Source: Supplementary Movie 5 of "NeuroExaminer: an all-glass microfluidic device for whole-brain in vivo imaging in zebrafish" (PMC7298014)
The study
The authors build a glass microfluidic chip that holds a live zebrafish larva without agarose under a light-sheet microscope, and test its imaging properties in two versions: open (a recess above the head) and closed (glass above the head).

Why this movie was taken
It is the recording of the brain in the closed version. The larva is 6 days post fertilization, Tg(elavl3:H2B-GCaMP6s) in the transparent crystal background, briefly treated with mivacurium chloride before loading. Neurons carry the calcium sensor GCaMP6s in their nuclei (grey, brighter when calcium rises). No stimulus is described for this recording. Single panel: each frame is a maximum intensity projection of 21 optical sections 10 µm apart, with illumination from left and right mirrors merged. Frames are about 3.48 s apart; 175 frames, about 10 min; clock in min:s.ms. No scale bar; the recorded field was about 735 µm wide, but whether the movie shows all of it is unsure.

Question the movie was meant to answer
What calcium signals can be seen across the brain of a larva held in the closed chip, and how do they change over time?

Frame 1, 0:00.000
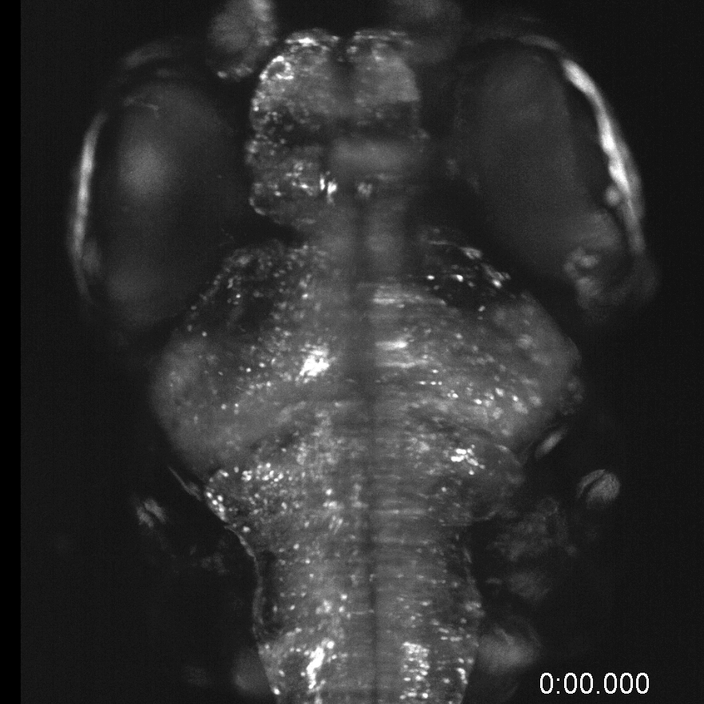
The larval brain is a roughly bilaterally symmetric network. From the nose backward, the forebrain lies between the eyes, the broad midbrain, including the optic tectum, processes vision, and the cerebellum and hindbrain coordinate movement, posture and autonomic output. When a neuron fires, voltage-gated channels admit calcium, some of which reaches the nucleus and brightens H2B-GCaMP6s. Nuclear calcium rises and clears over seconds, so at one volume per 3.48 s the reporter shows bouts of firing rather than single spikes. Mivacurium blocks acetylcholine receptors at the muscle, so motor circuits can be active without effective movement while the block lasts. With no stimulus described, the recording probes ongoing activity in the closed chip.

The brain already has a patchy distribution of high nuclear signal. Bright nuclei mark the forebrain, including a small group near the midline at its rear, probably habenular. A compact cluster stands out beside the midbrain midline, others lie in the lateral cerebellar region on both sides, and paired groups occupy the caudal hindbrain, among many dimmer neurons. These may be firing together, but one frame cannot separate high calcium from strong expression; only changes over time can. Light scatter and shadowing blur parts of one side, so left-right differences need caution.

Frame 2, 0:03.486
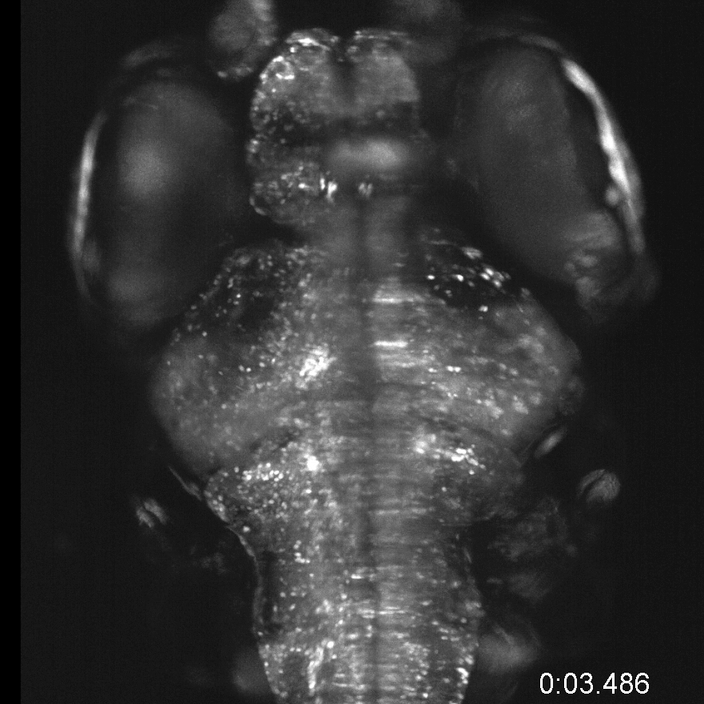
The hindbrain probably entered a shared active state within one volume. A compact group lit up medial to the lateral cerebellar cluster on one side, and a more diffuse group did so at a similar position on the other. In the separate optical sections of this recording these medial groups lie about 50 to 60 µm deeper than the brightest lateral cerebellar nuclei, so they are probably in the anterior hindbrain beneath the cerebellum. Such pairing would fit input shared by both sides, as in motor and balance circuits. On the first side, many small, densely packed nuclei, probably cerebellar granule cells, also stand out more. Hindbrain nuclei near the midline brightened, while the paired caudal groups and some nuclei at the cerebellar edge dimmed. The lateral cerebellar clusters and the midbrain cluster persist.

Firing could load nuclei with calcium this quickly. The caudal dimming is also compatible with cells that stopped firing: H2B-GCaMP6s decays with a time constant of about 3.5 to 4 s [PMC8154985], so roughly 60% of a signal can be lost between volumes. Texture in one eye and the forebrain changed too, so a slight movement is possible, but forebrain texture itself can change when its neurons fire.

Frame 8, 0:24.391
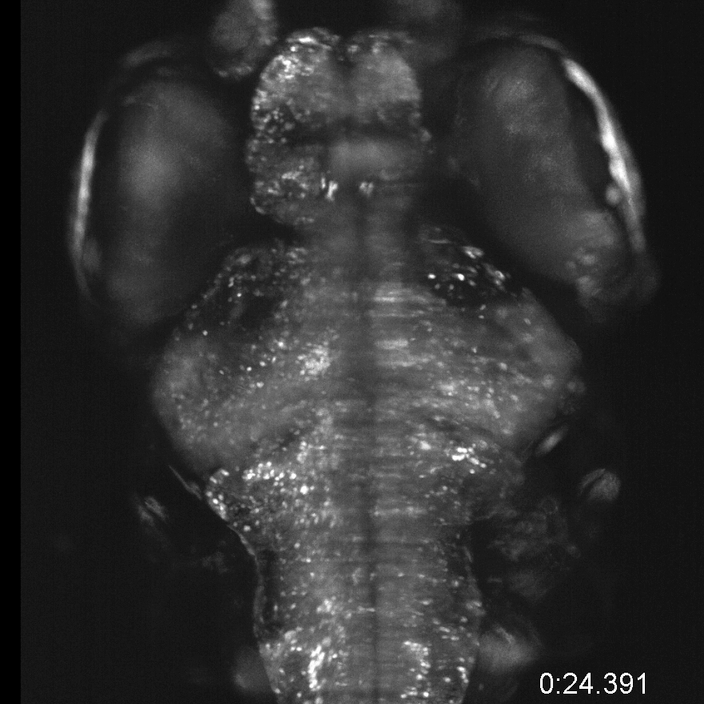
The hindbrain went through a shared bout of activity lasting roughly 20 s. Nuclear calcium spread from the compact medial groups to many neurons along both sides of the hindbrain midline, stayed high from about 7 to 14 s, then fell over the next three volumes. The medial groups had largely faded by 24 s, while the lateral cerebellar clusters stayed bright. This gradual decay fits nuclear calcium clearance after firing stops, so it strengthens the case for real coordinated activity. With no stimulus described, the bout was probably internally generated, perhaps a motor command blunted by mivacurium, but no behaviour is measured here.

The paired caudal hindbrain groups did the opposite: they kept dimming through the first volumes of the bout and became prominent again as it ended. In the separate sections they dim in place without reappearing at a neighbouring depth, so they probably stopped firing, perhaps through inhibition between circuits.

The midbrain cluster followed neither pattern. It has faded steadily since the first volume, as a response to the blue light sheet might: 488 nm light is visible to the larva, which is expected to habituate quickly [PMC3620503]. Bleaching or settling could add to this decline.

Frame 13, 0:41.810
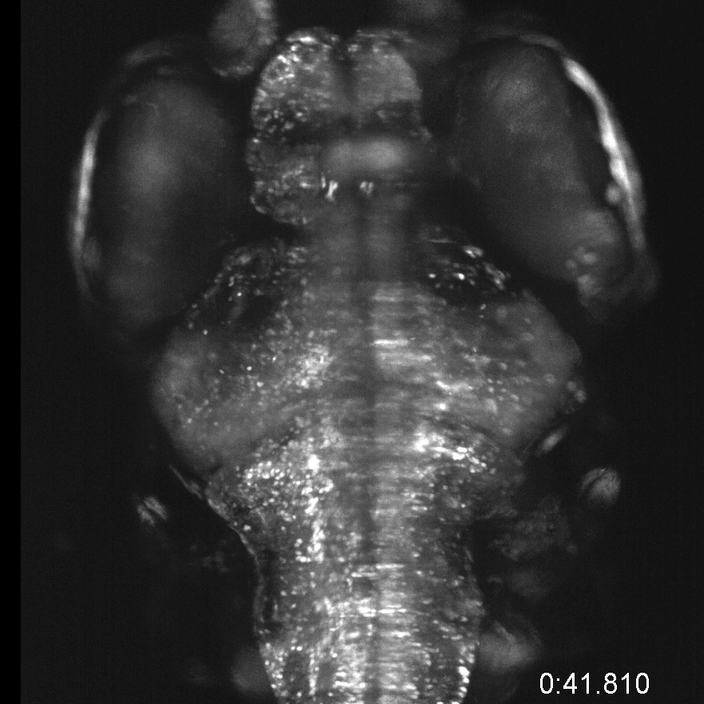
The hindbrain rested for about 10 s, then entered a second, stronger shared bout. Nuclear calcium changed little until about 35 s. By 38 s the compact medial groups had lit again on both sides, together with a column of hindbrain neurons beside the midline. One volume later the column was brighter and activity had spread through the caudal hindbrain and into medial midbrain neurons, most clearly on one side.

Recruitment of similar groups about 35 s after the first onset suggests a recurring network state, in which recurrent excitation and connections across the midline probably spread firing. A motor command remains plausible but untested.

The paired caudal groups dimmed again as the bout grew, repeating their opposite timing. They lost signal over two to three volumes, no faster than the nuclear sensor can clear calcium, and the forebrain and eyes show no matching change in depth. This supports inhibition of the caudal neurons while the rest of the hindbrain fires. The probable habenular cells show no sign of joining: they have faded slowly since the start, with no change at the bout.

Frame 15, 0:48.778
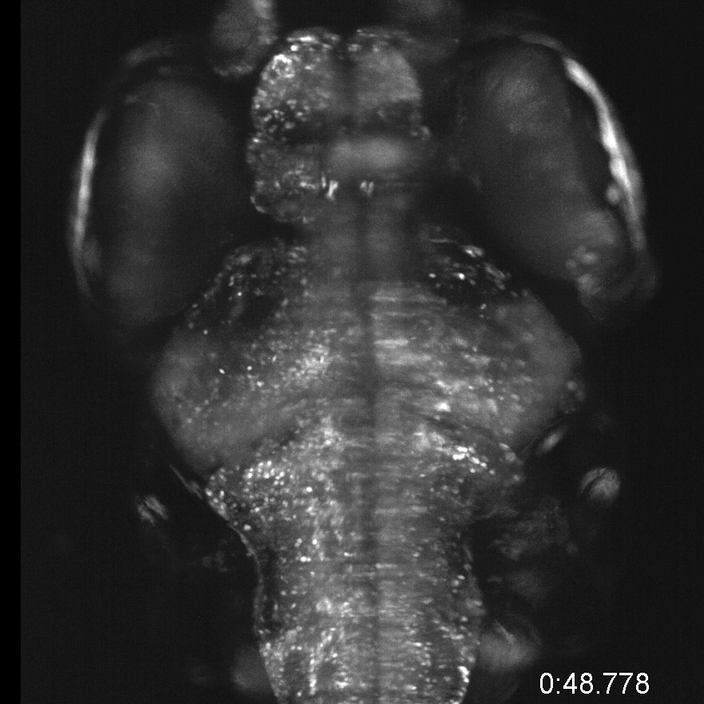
The second bout held for one more volume and then collapsed across the hindbrain. At 45 s the column beside the midline and the medial groups were still bright, and a caudal hindbrain group near the midline had strengthened, so recruitment was probably still shifting backward. By 49 s all three had dimmed sharply on both sides, while the lateral cerebellar clusters stayed bright. The sparing of those clusters argues against a general loss of signal.

Such a shared ending suggests that network drive stopped together, perhaps through inhibition or synaptic fatigue. About a third to a half of the extra signal remained after one volume, which is close to what H2B-GCaMP6s would leave if firing had simply ceased. The first bout, with its slower fall, probably tapered instead of stopping at once.

Nuclei at the cerebellar edge brightened on both sides as the bout ended, probably released from inhibition. The caudal paired groups show no clear rebound yet.

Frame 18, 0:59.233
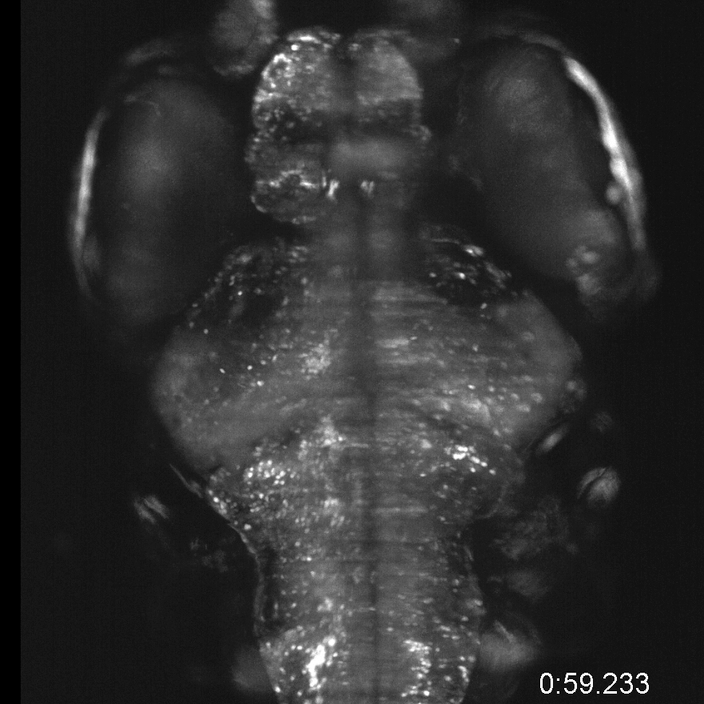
The hindbrain has returned to its between-bout state: the column beside the midline and the scattered neurons around it keep fading over about 10 s, while the paired caudal groups become active again on both sides. The column's slower tail, after the steep drop at 49 s, fits residual nuclear calcium clearing once firing has ended. One medial group remains faintly visible, and the lateral cerebellar clusters stay bright.

The caudal groups brightened by 52 s, strengthened by 56 s and stayed bright at 59 s. This repeats their recovery after the first bout. Because they lagged the bout's end and built up over successive volumes in the same sections, renewed firing explains them better than a return to a resting depth. Their neurons are probably released from inhibition, or fire in a rebound after it. In the separate optical sections they lie dorsal to the midline neurons that fire in the bouts, so the ventral inferior olive is an unlikely source; a dorsal vagal-related population is one possibility.

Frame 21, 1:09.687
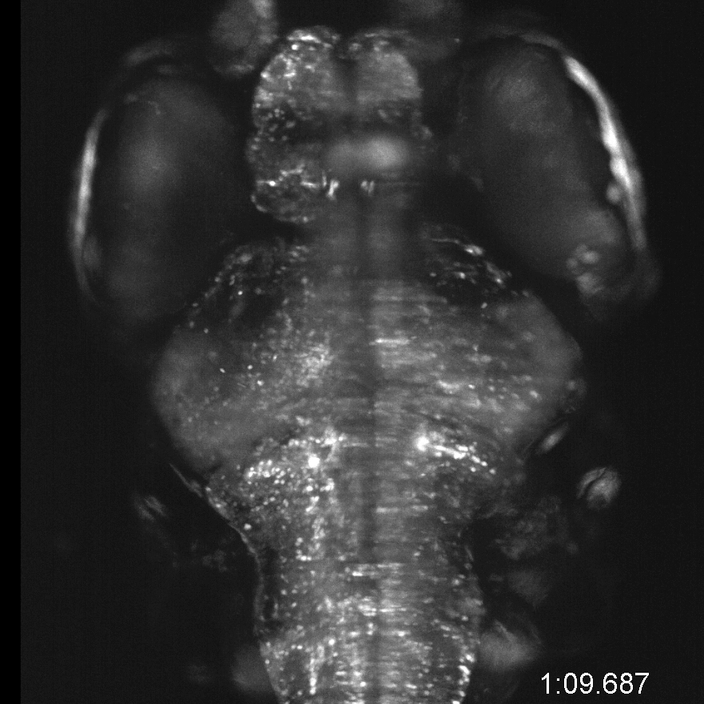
The hindbrain rested until about 66 s, then entered a third shared bout within one volume. By 70 s compact medial groups had lit intensely on both sides, with a hindbrain column, clearer on one side, and many caudal neurons near the midline. Onsets near 3, 38 and 70 s suggest a loosely recurring state lasting tens of seconds, probably set by slow recovery from synaptic fatigue or inhibition, or by a shared arousal input. No build-up is visible beforehand, so recruitment was faster than this sampling resolves.

The paired caudal groups stayed bright throughout the rest, then began to fade at onset, a third repeat of their opposite timing. The loss in this volume is no larger than calcium clearance allows, so silencing by inhibition is enough to explain it.

A diffuse patch ahead of the habenular cells also brightened. It lies in the deepest forebrain sections, spans several of them, and gained signal in all of them without moving, so a deep forebrain population probably joins the bouts. Blur hides its single cells.

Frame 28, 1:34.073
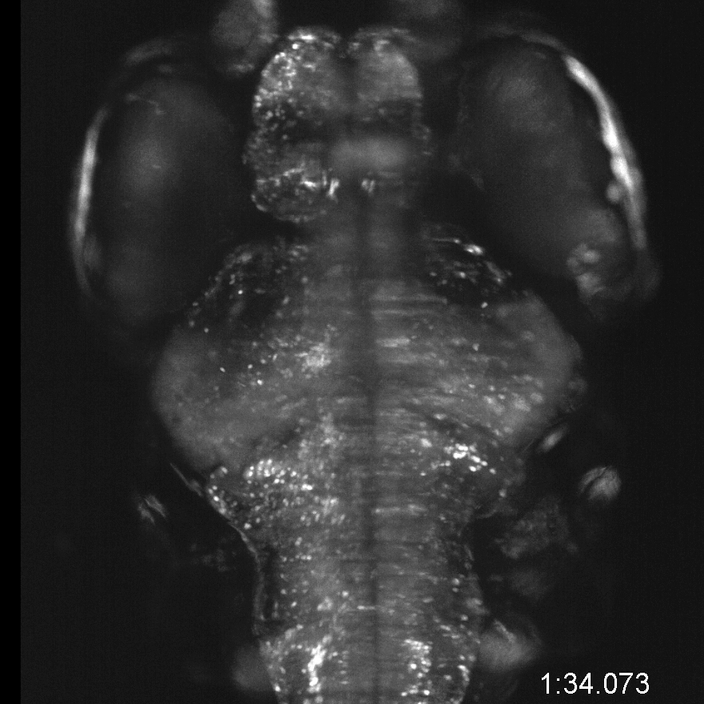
The third bout peaked early and then wound down over roughly 20 s, after which the hindbrain re-entered its between-bout state. The medial groups and the hindbrain column stayed strongly active at 73 s, began fading by 77 s on both sides, and kept a weaker signal until 87 s. This slow decline resembles the first bout and fits firing that tapers, probably as synapses fatigue or inhibition builds. The lateral cerebellar clusters again stayed bright.

Between 87 and 91 s the remaining column and medial signal dropped faster, while the paired caudal groups and nuclei at the cerebellar edge became prominent; the caudal groups strengthened further by 94 s. Their silence throughout a 20 s bout, and their build-up after it, show that their opposite timing follows the length of the bout. This supports sustained inhibition during the bout and renewed firing on release.

The diffuse forebrain patch persisted through the bout and dimmed as it ended, again as a deep population sharing the active state would.

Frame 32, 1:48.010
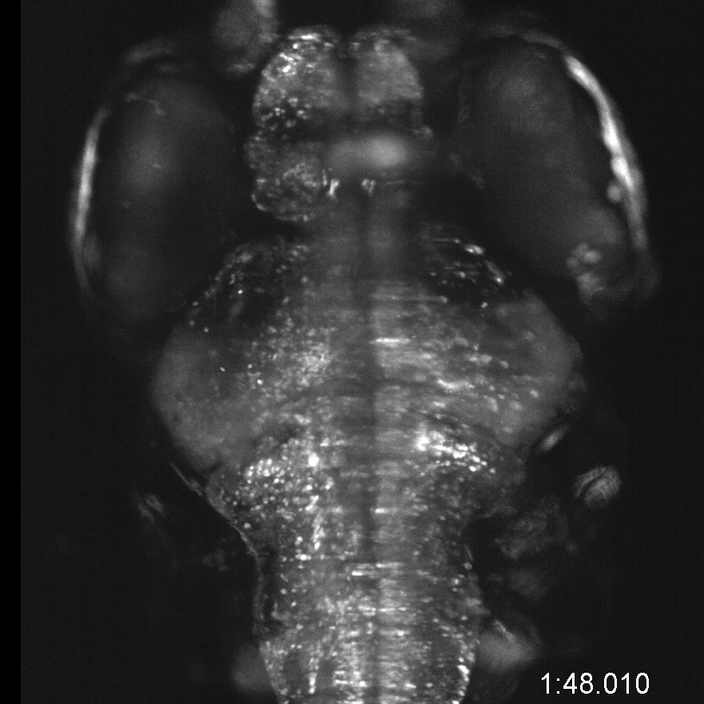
The hindbrain rested until 1:41, then entered a fourth shared bout within one volume. By 1:44.5 the compact medial groups had lit on both sides, with the column (again clearer on one side) and many caudal neurons near the midline. By 1:48 activity held there while medial midbrain neurons brightened further, as though recruited later.

Onsets now fall near 3, 38, 70 and 104 s, 32 to 35 s apart, although bout length varied. The short second bout did not bring an earlier restart, so simple recovery from fatigue explains the rhythm less well than a slow pacing process or rhythmic input. A known larval hindbrain oscillator alternates between sides to set turn direction [PMC4841782]; here both sides fire together, so this is probably a different circuit or state.

The caudal groups and cerebellar-edge nuclei faded at onset, and the deep forebrain patch brightened again. Their repeated coupling makes a brain-wide state the likely explanation: some populations are driven and others silenced together.

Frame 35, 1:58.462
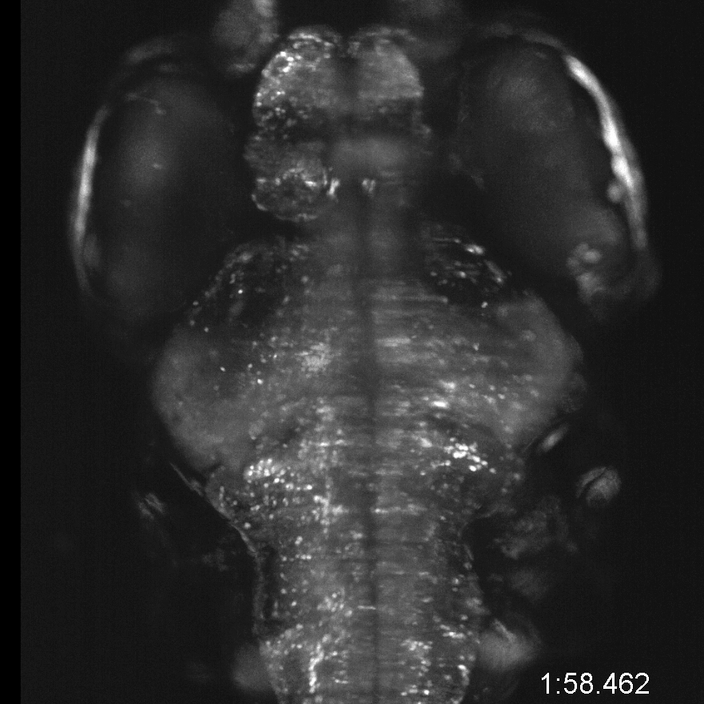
The fourth bout shut down in about 10 s, and the hindbrain is returning to its between-bout state. By 1:51.5 one compact medial group and the caudal midline neurons had lost about half their signal, while the other medial group and the hindbrain column kept more of theirs. By 1:55 the column and medial midbrain neurons had dropped too, and the paired caudal groups re-emerged, becoming prominent by 1:58. Drive probably fails unevenly across the network, or nuclear calcium clears at different rates in different cells. The lateral cerebellar clusters again stayed bright.

The deep forebrain patch dimmed gradually over the same volumes, as the hindbrain did, which fits a population that shares the active state.

Bouts have lasted roughly 20, 10, 20 and 10 s despite similar onset intervals, suggesting that starting and stopping are controlled separately; four bouts cannot establish true alternation.

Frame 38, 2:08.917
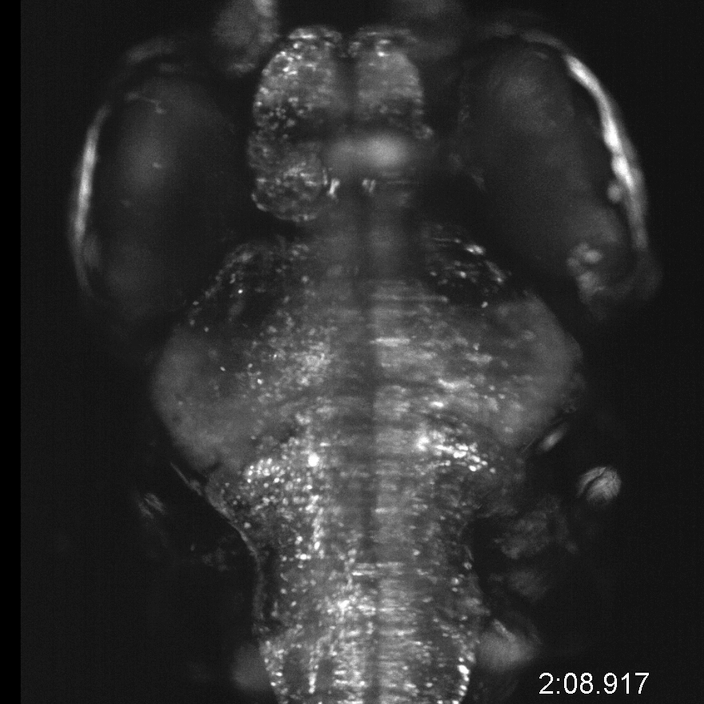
The hindbrain rested only briefly before entering a fifth shared bout. At 2:02 the paired caudal groups were still strong, as between earlier bouts. By 2:05 the compact medial groups had lit on both sides, along with caudal neurons near the midline. The hindbrain column, clearer on one side, had reached less than half its peak by then and was bright by 2:09, with medial midbrain neurons also rising. The medial groups and caudal midline therefore ran ahead of the column, suggesting that drive reaches it later, unless the column's nuclear signal simply rises more slowly.

This onset came about 21 s after the last, so the earlier idea of a regular 32 to 35 s pacemaker is weakened. Irregular triggering, by noisy recurrent excitation or arousal input, or a change in the pacing itself, now fits better.

The caudal groups again faded as the bout grew, and the deep forebrain patch brightened over the same two volumes, repeating the pattern of driven and silenced populations.

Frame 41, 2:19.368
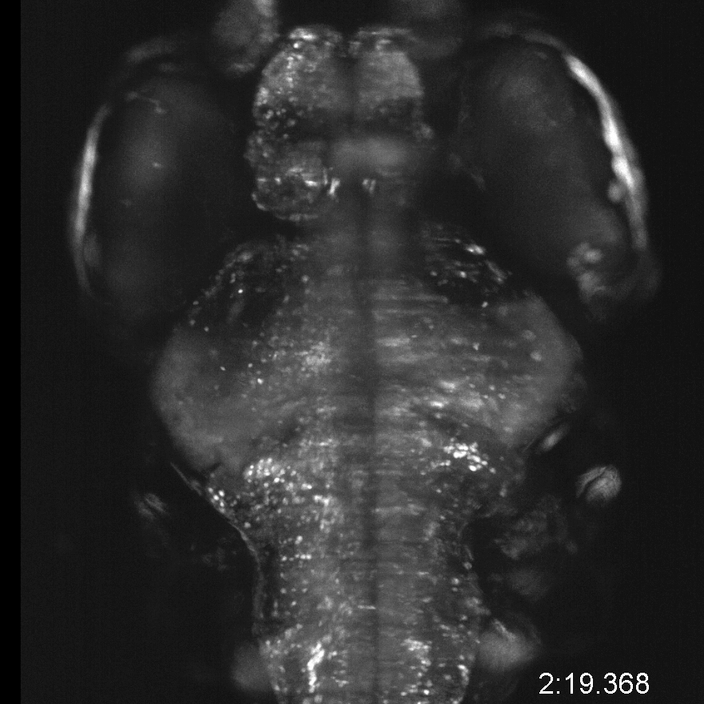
The fifth bout has ended after about 10 s, and the hindbrain is returning to its between-bout state. By 2:12 one medial group had lost about half its signal, while its partner on the other side and the column kept more, until a broad drop at 2:16. That one medial group has now been both early to rise and early to fall, so it may follow a briefer drive than the rest; different calcium handling in its nuclei could produce the same order.

Bouts now run roughly 20, 10, 20, 10 and 10 s, so strict alternation of long and short bouts no longer holds; stopping probably depends on variable inhibition or fatigue.

The paired caudal groups recovered progressively, first on one side at 2:16 and then strongly on both by 2:19, which again favours renewed firing. Cerebellar-edge nuclei on one side also brightened by 2:16. The deep forebrain patch faded over the same volumes, in step with the hindbrain.

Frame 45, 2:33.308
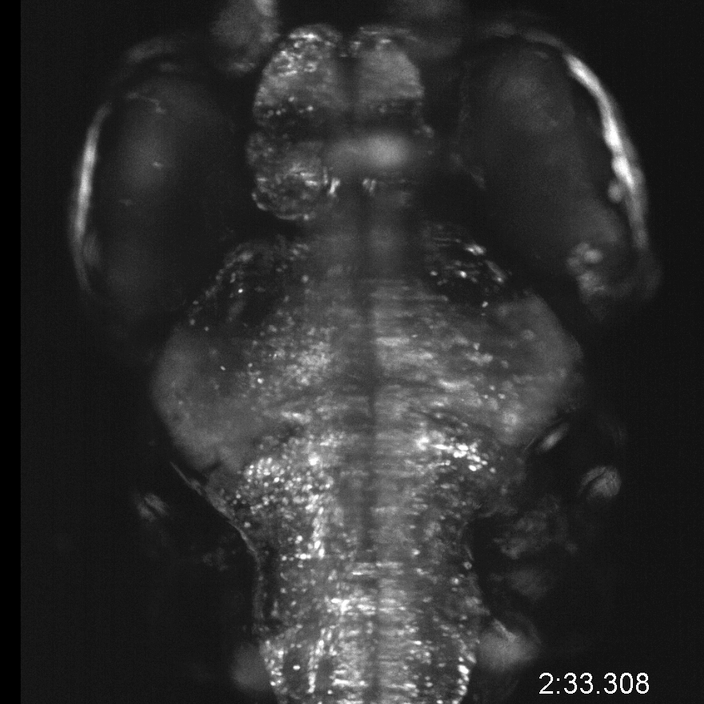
The hindbrain rested through 2:26, then entered a sixth shared bout. By 2:30 the compact medial groups had lit on both sides, and the hindbrain column and neurons near the caudal midline had begun to brighten. By 2:33 one medial group was already slightly dimmer, while its partner, the column, caudal neurons and medial midbrain were still strengthening. This again places that medial group early and suggests transient drive there with later or more sustained recruitment elsewhere, although slower nuclear calcium accumulation could mimic the lag.

Onset came about 25 s after the last, so bouts are now closer together than at first, which suggests rising excitability, more frequent arousal input or faster pacing.

Cerebellar-edge nuclei on one side had begun to fade just before onset and dropped steeply at it, so most of their loss remains locked to the bout. The paired caudal groups stayed bright until onset and then faded as the forebrain patch strengthened, the sixth repeat of their opposite timing.

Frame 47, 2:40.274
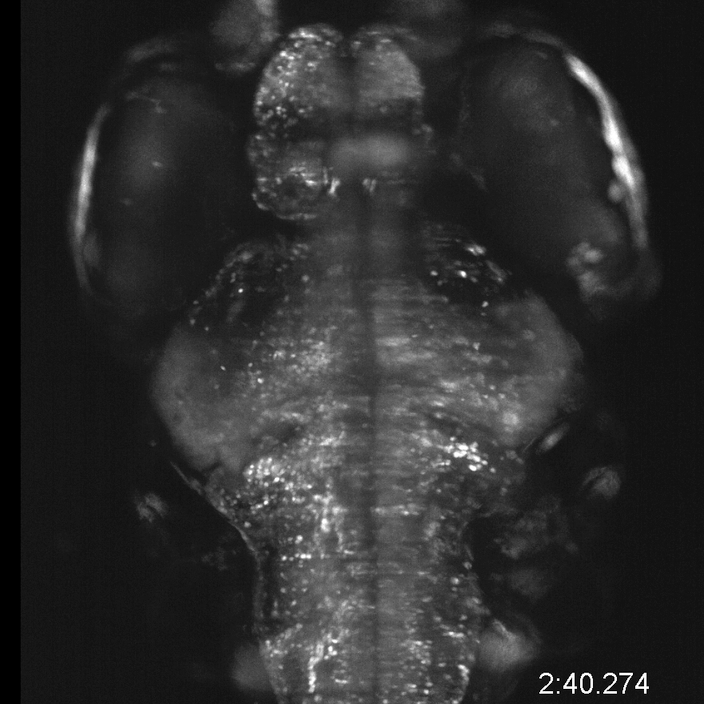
The sixth bout is winding down after about 10 s, and the hindbrain is heading back to its between-bout state. By 2:37 one medial group had lost most of its signal, while its partner, the hindbrain column, caudal midline neurons and medial midbrain had dimmed less; by 2:40 all had weakened further, though some nuclei at the front of the column stayed bright. The same medial group has again declined first, as in the fourth and fifth bouts. The stepwise fall fits drive stopping and nuclear calcium clearing, while the lateral cerebellar clusters stayed bright.

The last three bouts have all been short, so stopping may now be quicker, through stronger inhibition or incomplete recovery from fatigue, though this remains a guess.

The paired caudal groups began to brighten on both sides by 2:40, again lagging the end of the bout. The cerebellar-edge nuclei did not return this time, so the two populations that oppose the bouts need not be released together. The deep forebrain patch dimmed along with the hindbrain.

